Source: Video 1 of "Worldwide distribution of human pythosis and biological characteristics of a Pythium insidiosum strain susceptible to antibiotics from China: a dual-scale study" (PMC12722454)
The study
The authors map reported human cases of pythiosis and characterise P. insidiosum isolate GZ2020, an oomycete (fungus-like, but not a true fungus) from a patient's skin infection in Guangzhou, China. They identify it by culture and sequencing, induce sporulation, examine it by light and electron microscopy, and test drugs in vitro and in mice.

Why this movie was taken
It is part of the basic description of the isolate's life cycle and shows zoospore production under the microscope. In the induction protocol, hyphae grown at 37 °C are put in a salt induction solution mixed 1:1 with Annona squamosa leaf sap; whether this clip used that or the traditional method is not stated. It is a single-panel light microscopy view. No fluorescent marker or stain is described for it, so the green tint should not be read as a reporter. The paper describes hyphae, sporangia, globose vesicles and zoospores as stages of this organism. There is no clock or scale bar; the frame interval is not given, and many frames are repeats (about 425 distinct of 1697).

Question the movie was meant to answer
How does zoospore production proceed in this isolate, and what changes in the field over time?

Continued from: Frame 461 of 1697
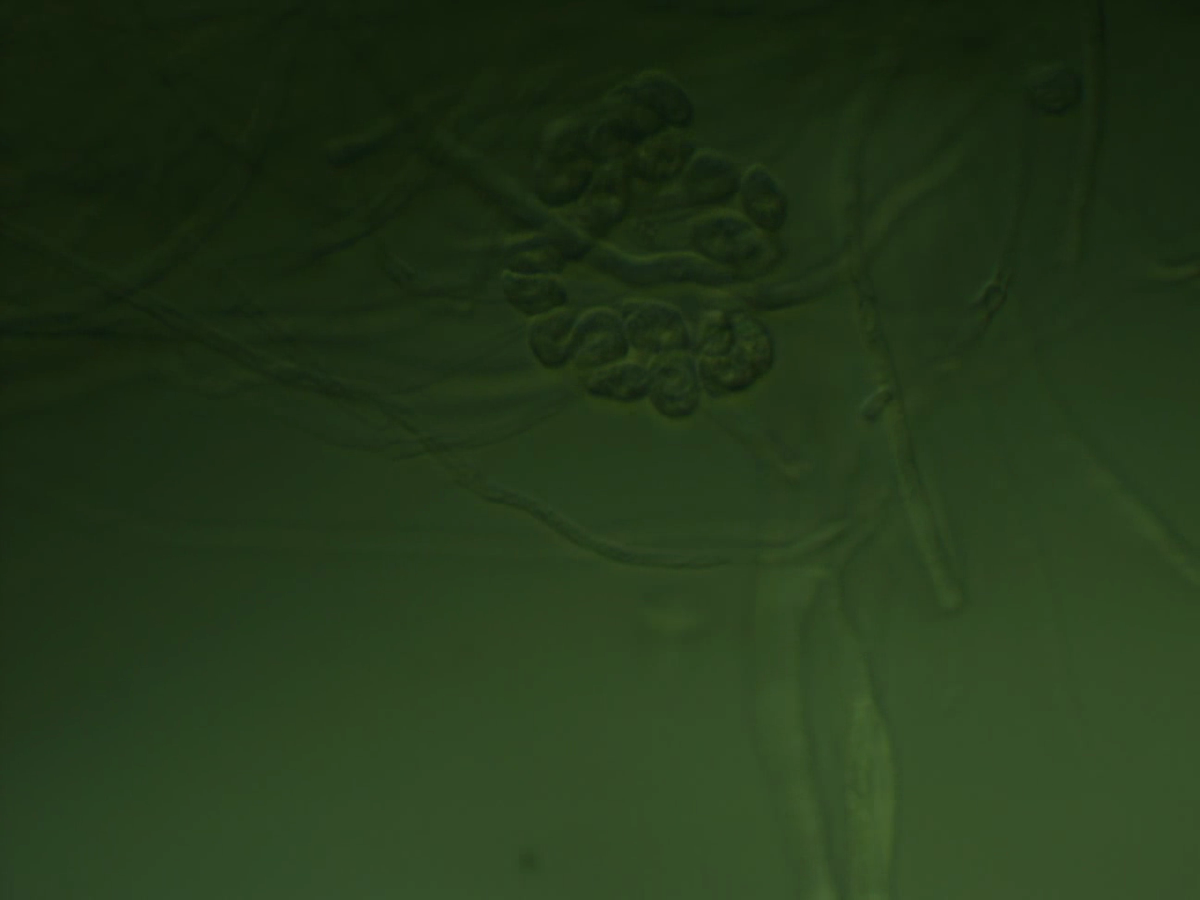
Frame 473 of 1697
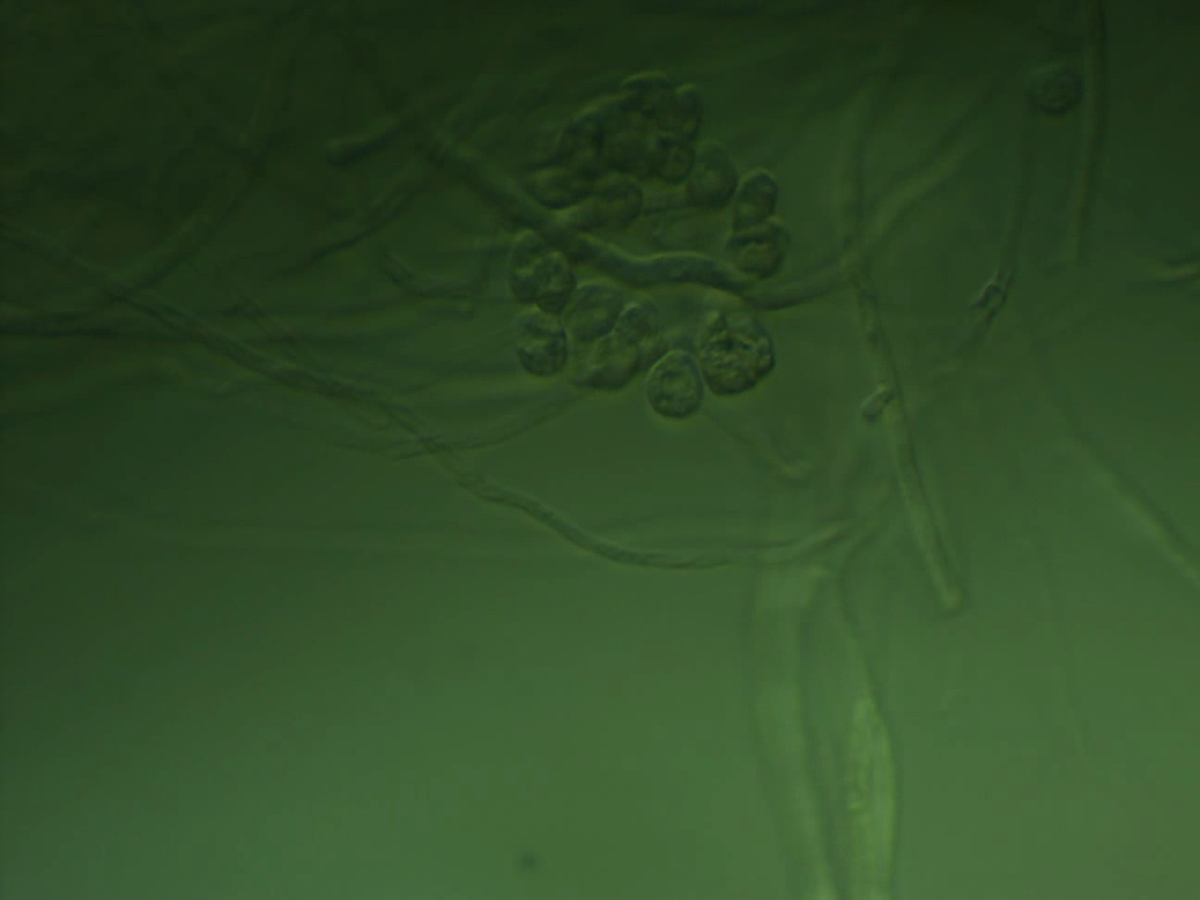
The zoospores keep circulating inside the vesicle and none is seen to escape. The free-swimming cell below the hyphae vanishes almost at once without being seen to join the cluster, so it probably swam out of the focal plane. That fits a fast swimmer, and suggests some zoospores were already loose nearby.

Within the brood, the spore lying along the rim beside the central hypha is replaced by a rounded, overlapping group, with another cell just below. On the opposite rim, two spores slide into a stack. Others in the lower group move inward, leaving the lowest spore rounded and nearly isolated. Such independent movements still favour flagellar beating, and the unchanged outer limit favours an intact envelope.

The lowest spore and its coarse, granular neighbour, earlier called the lower-right pair, again stay put. They may be stuck or less motile, and the neighbour could be an incompletely separated cell rather than two. The hyphae and lone round cell are unchanged as the light recovers.

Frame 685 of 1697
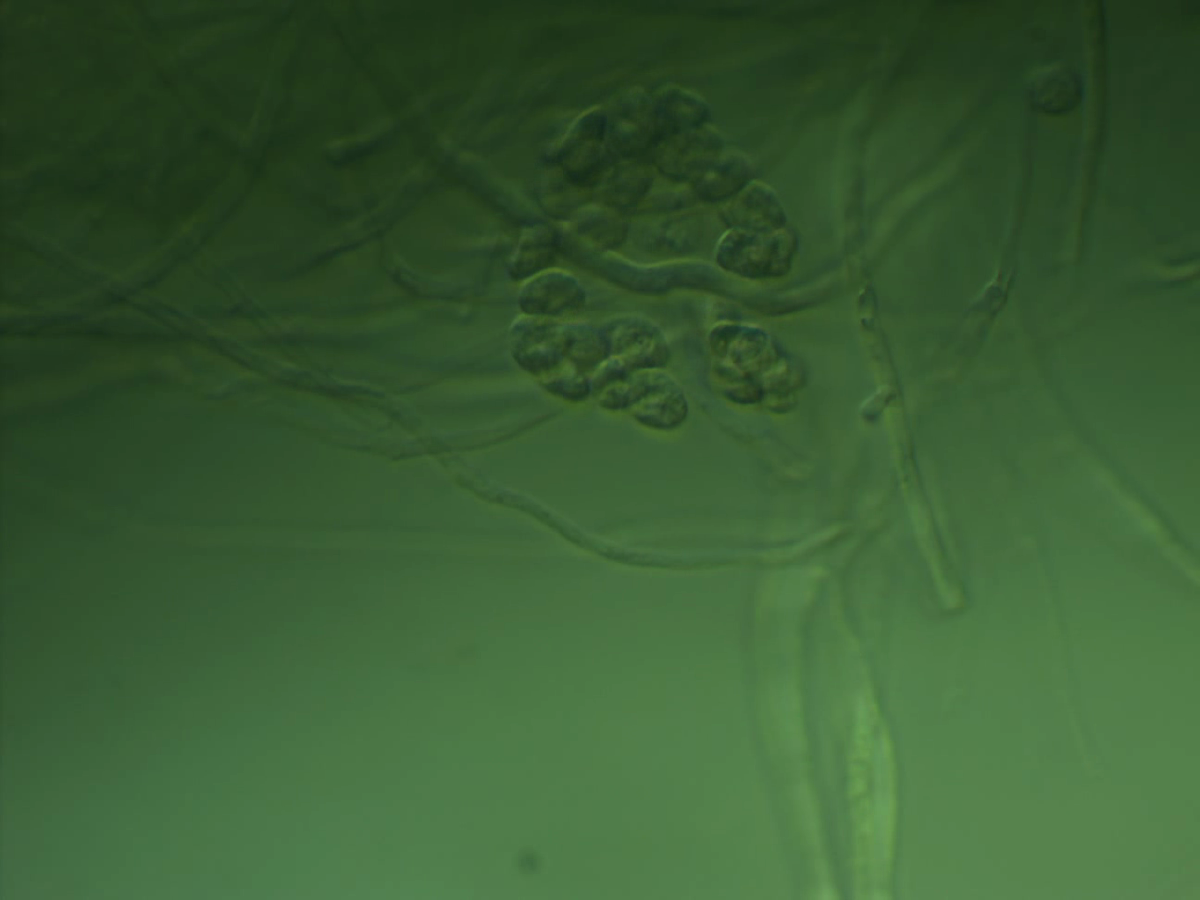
The brood remains confined while its zoospores keep moving, and this longer interval shows that even the quietest ones are mobile. The lowest spore turns from round to flattened to a tilted oval, then ends up against the lower group, opening a gap beside its coarse, granular neighbour. That neighbour resolves into at least two rounded cells, which regroup and now form an elongated cluster. This corrects the earlier suggestion that these cells might be stuck or incompletely separated: they were probably overlapping zoospores, briefly wedged.

Spores elsewhere along the rim pair, slide apart and change shape beside the fixed central hypha, consistent with flagellated, wall-less cells turning in a tight space. The brood bulges only slightly at its lower right, so the envelope probably still holds, perhaps yielding locally.

Free swimmers, probably zoospores, briefly cross the open medium at least twice more. None is seen leaving this vesicle, strengthening the case for an earlier discharge elsewhere. The lone round cell stays put, still consistent with a cyst.

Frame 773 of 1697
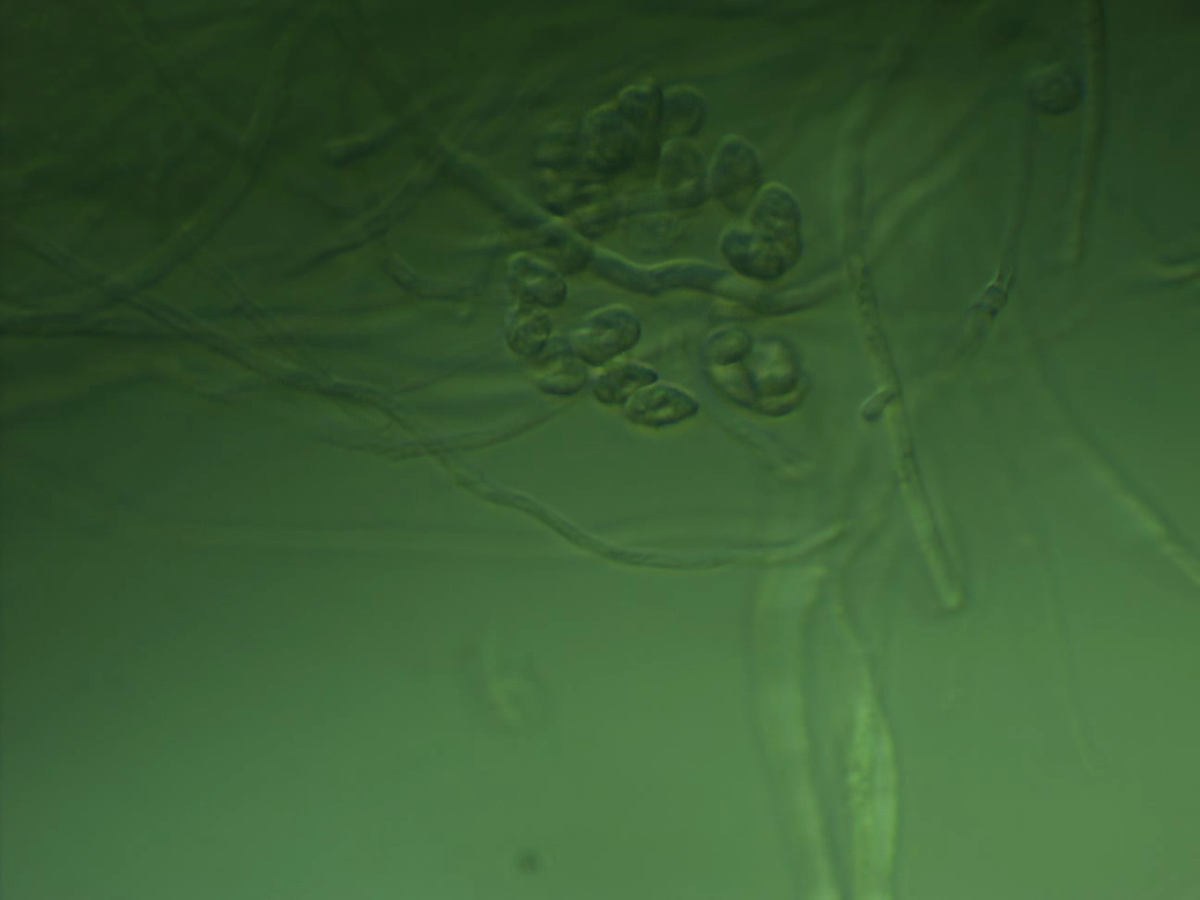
The vesicle may have lost its first zoospore: one cell appears to separate from the group at the brood's lower right, where a slight bulge was noted before. That group first stretches outward. Its outermost, already defocused member then sits apart as a faint rounded body beyond the former limit and fades, leaving a more compact group of about three cells. A local weakening of the envelope could let a spore slip out, but the cell might instead have moved to another depth, or been a swimmer passing by.

The rest of the brood does not scatter, so there is no general burst. Its zoospores still turn, pair and separate around the fixed central hypha, and more gaps show between rounded and oval cells along the rim, consistent with continued flagellar beating.

A blurred swimmer, probably a zoospore, crosses the medium below late in the interval. It cannot be traced to the departing cell, so earlier discharge elsewhere remains possible.

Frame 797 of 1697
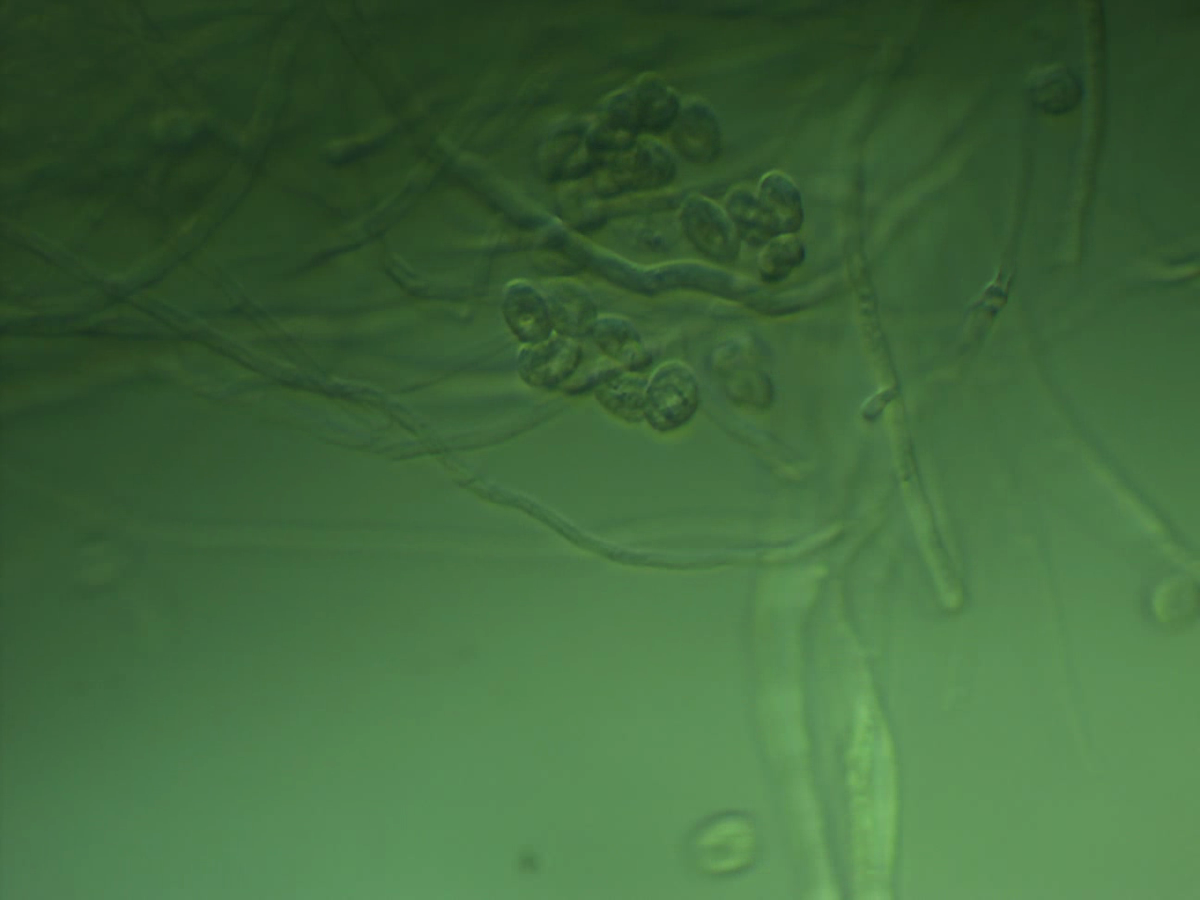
The brood seems to be releasing zoospores one or a few at a time rather than bursting. The group at its lower right shrinks from about three or four overlapping cells to a pair, then to one distinct cell with a blurred partner, and ends as two faint, defocused ovals. At the same time more free cells, probably zoospores, appear in the open medium: one rounded cell arrives below the hyphae, and others show as a streak or blurred bodies farther away. This strengthens the case for a local opening in the envelope, but no cell can be followed from group to medium, and some may only have changed depth.

The rounded newcomer shifts only slightly after arriving, unlike earlier swimmers. It may be pausing or turning in place; encystment would need longer immobility to support it.

The other zoospores still turn and regroup around the fixed central hypha without scattering, so something, probably remaining envelope or mutual adhesion, still holds them.

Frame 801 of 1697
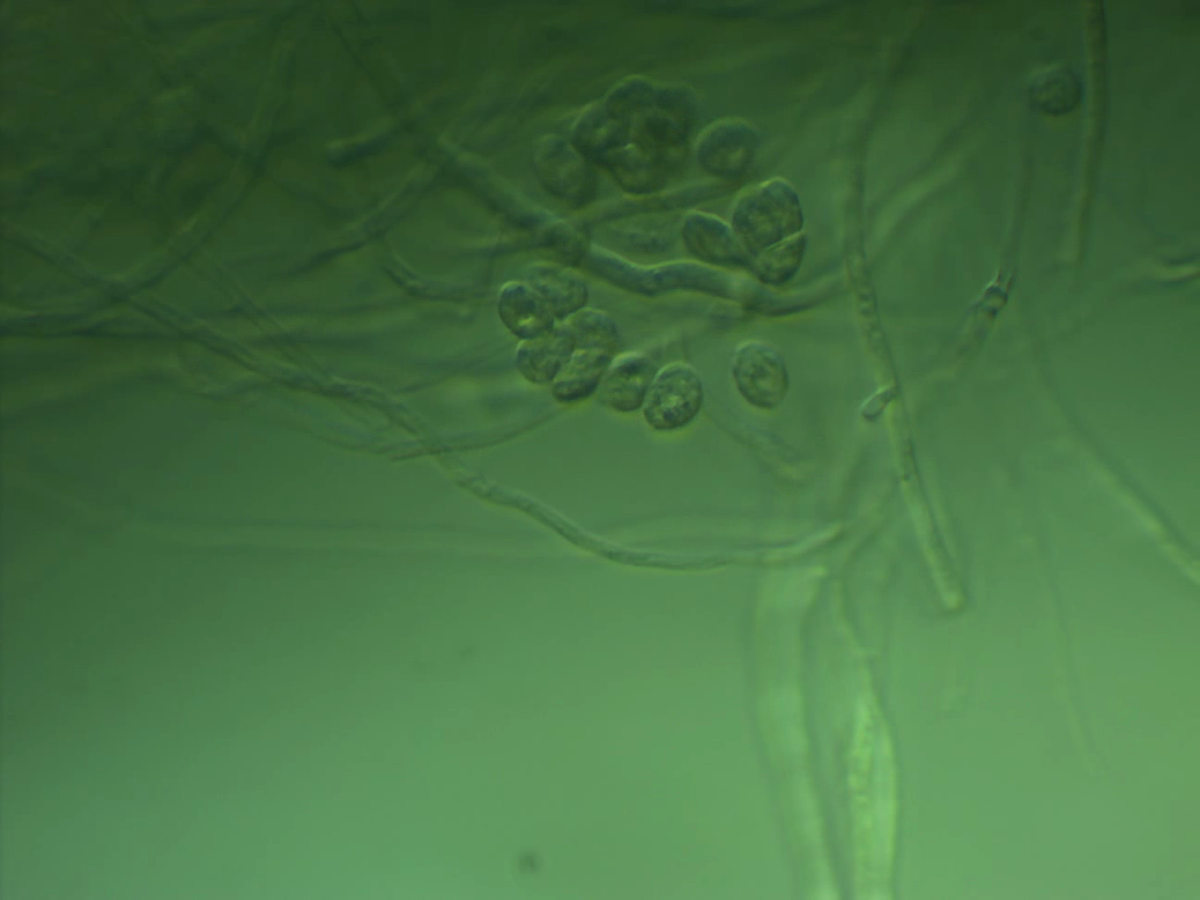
The brood probably sheds another zoospore: the two faint ovals at its lower right give way to a single sharp cell, while a blurred streak appears just beyond them, on the outer side, and is then gone. This is the closest view yet of a departure from the group, although a passing swimmer could also have made the streak. The remaining spore turns from a tilted oval to a rounder profile without leaving. Because it comes back into focus beside unchanged hyphae, part of the group's earlier fading was a change in depth rather than loss.

The rounded newcomer in the medium vanishes, with a streak beside its former position, so it was a swimmer pausing or turning, not a settling cyst. Most other free cells also leave view; one faint, defocused round body lingers among the hyphae some way from the brood, perhaps pausing in the same manner.

The rest of the brood loosens without bursting. Spores at both sides of the upper group now stand apart, and the lower rim's cells are more distinct, as flagellated cells losing mutual contact would be. Some restraint probably remains.

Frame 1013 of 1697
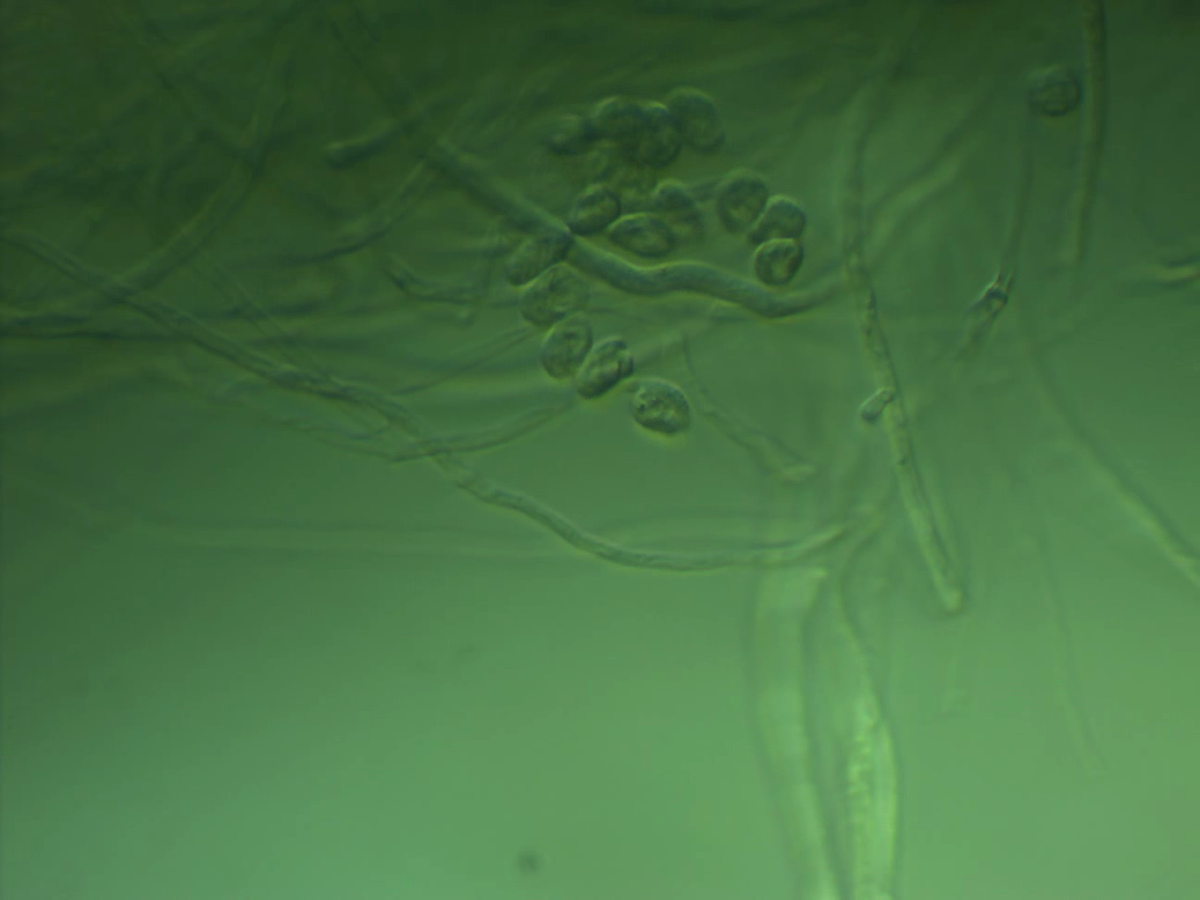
The brood loses the spore that stood alone at its lower right, the clearest departure so far. This zoospore first narrows into a spindle with its pointed end facing outward, then disappears, while its neighbours and the hyphae stay in focus. It may have squeezed through a weak point in the envelope or simply turned edge-on and swum off. The exit itself is not seen, and a dive out of focus remains possible. Blurred free cells, probably zoospores, appear soon afterward in the medium below, but none can be traced to it. Later another free cell, round and granular, appears sharply over the neighbouring granular hypha, stays for a few images and goes, so contact with a hypha can be brief and reversible.

The remaining zoospores stay together and redistribute. The lower group thins to a loose line of about five cells, while more cells occupy the space above the central hypha, so some probably crossed over. The area the spores cover also falls by about a sixth, so more than one has probably left. Individual shapes still switch between round and oval, consistent with flagellar beating. The arc-like outer limit persists, suggesting residual envelope or adhesion and gradual release rather than a burst. The lone round cell remains fixed, as a cyst would.

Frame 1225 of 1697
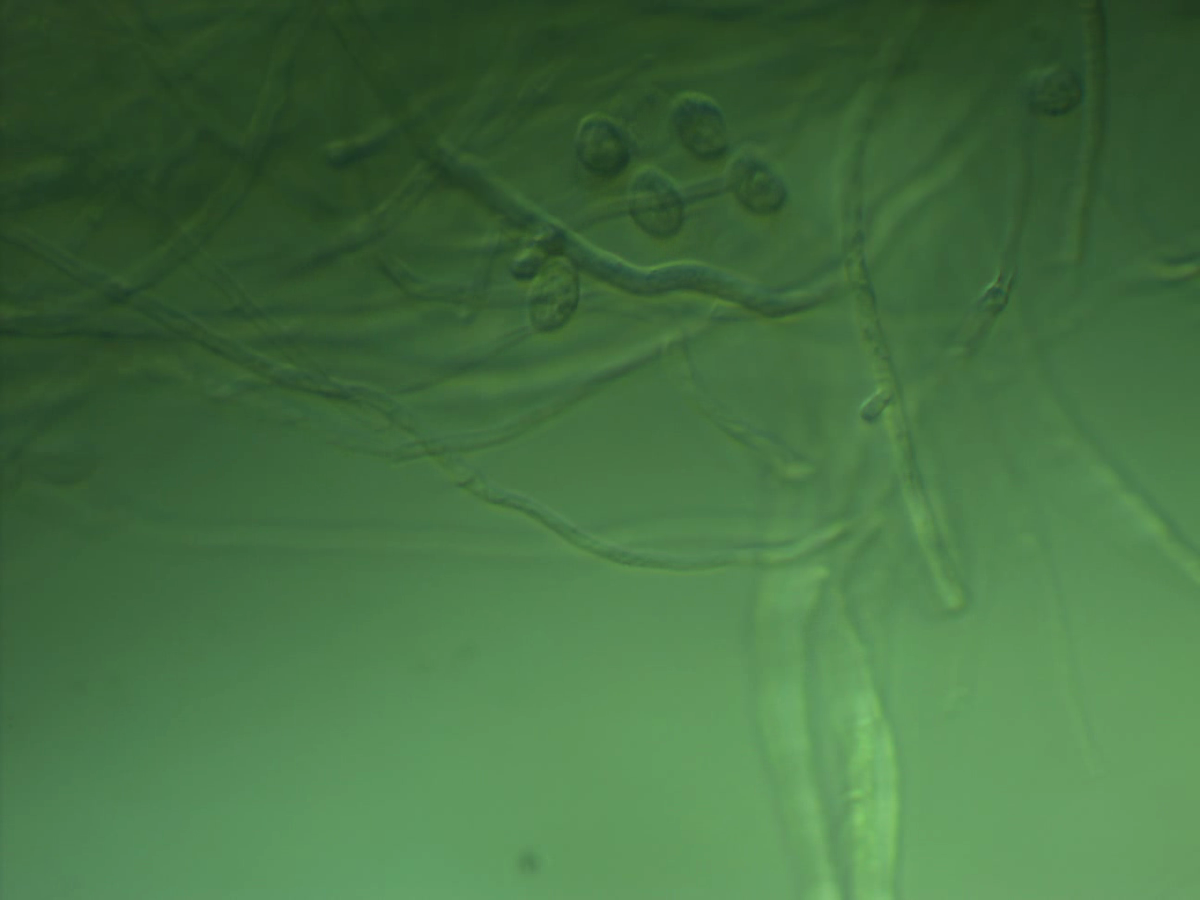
The brood is now emptying in earnest: roughly fifteen or more zoospores fall to about six. Loss from the upper group is gradual, while the last four or five cells below the central hypha vanish together late in the interval. The hyphae stay in focus, so departure explains this better than a focus shift. Blurred swimmers cross the medium meanwhile, as released zoospores would, though none can be traced back. The envelope has probably opened or dissolved, yet the cells still leave over time rather than in one burst.

Before leaving, the outermost spore turns from pointed to notched, matching the kidney shape and groove described for P. insidiosum zoospores (PMC11390559). The four remaining above the hypha are well separated, so crowding no longer holds them; residual envelope or weak motility might. A faint, thin-edged round outline with few contents shows among them, perhaps a defocused or emptied cell.

At the end a blurred spore passes from the upper group across the central hypha and sharpens on its outer side as a larger oval. The small bodies beside it belong to another spore, visible there just before and now partly hidden by the hypha.

The departures expose a thin tube running into the brood's centre, a better candidate for the discharge tube than the thick central hypha, though it may only be another hypha.

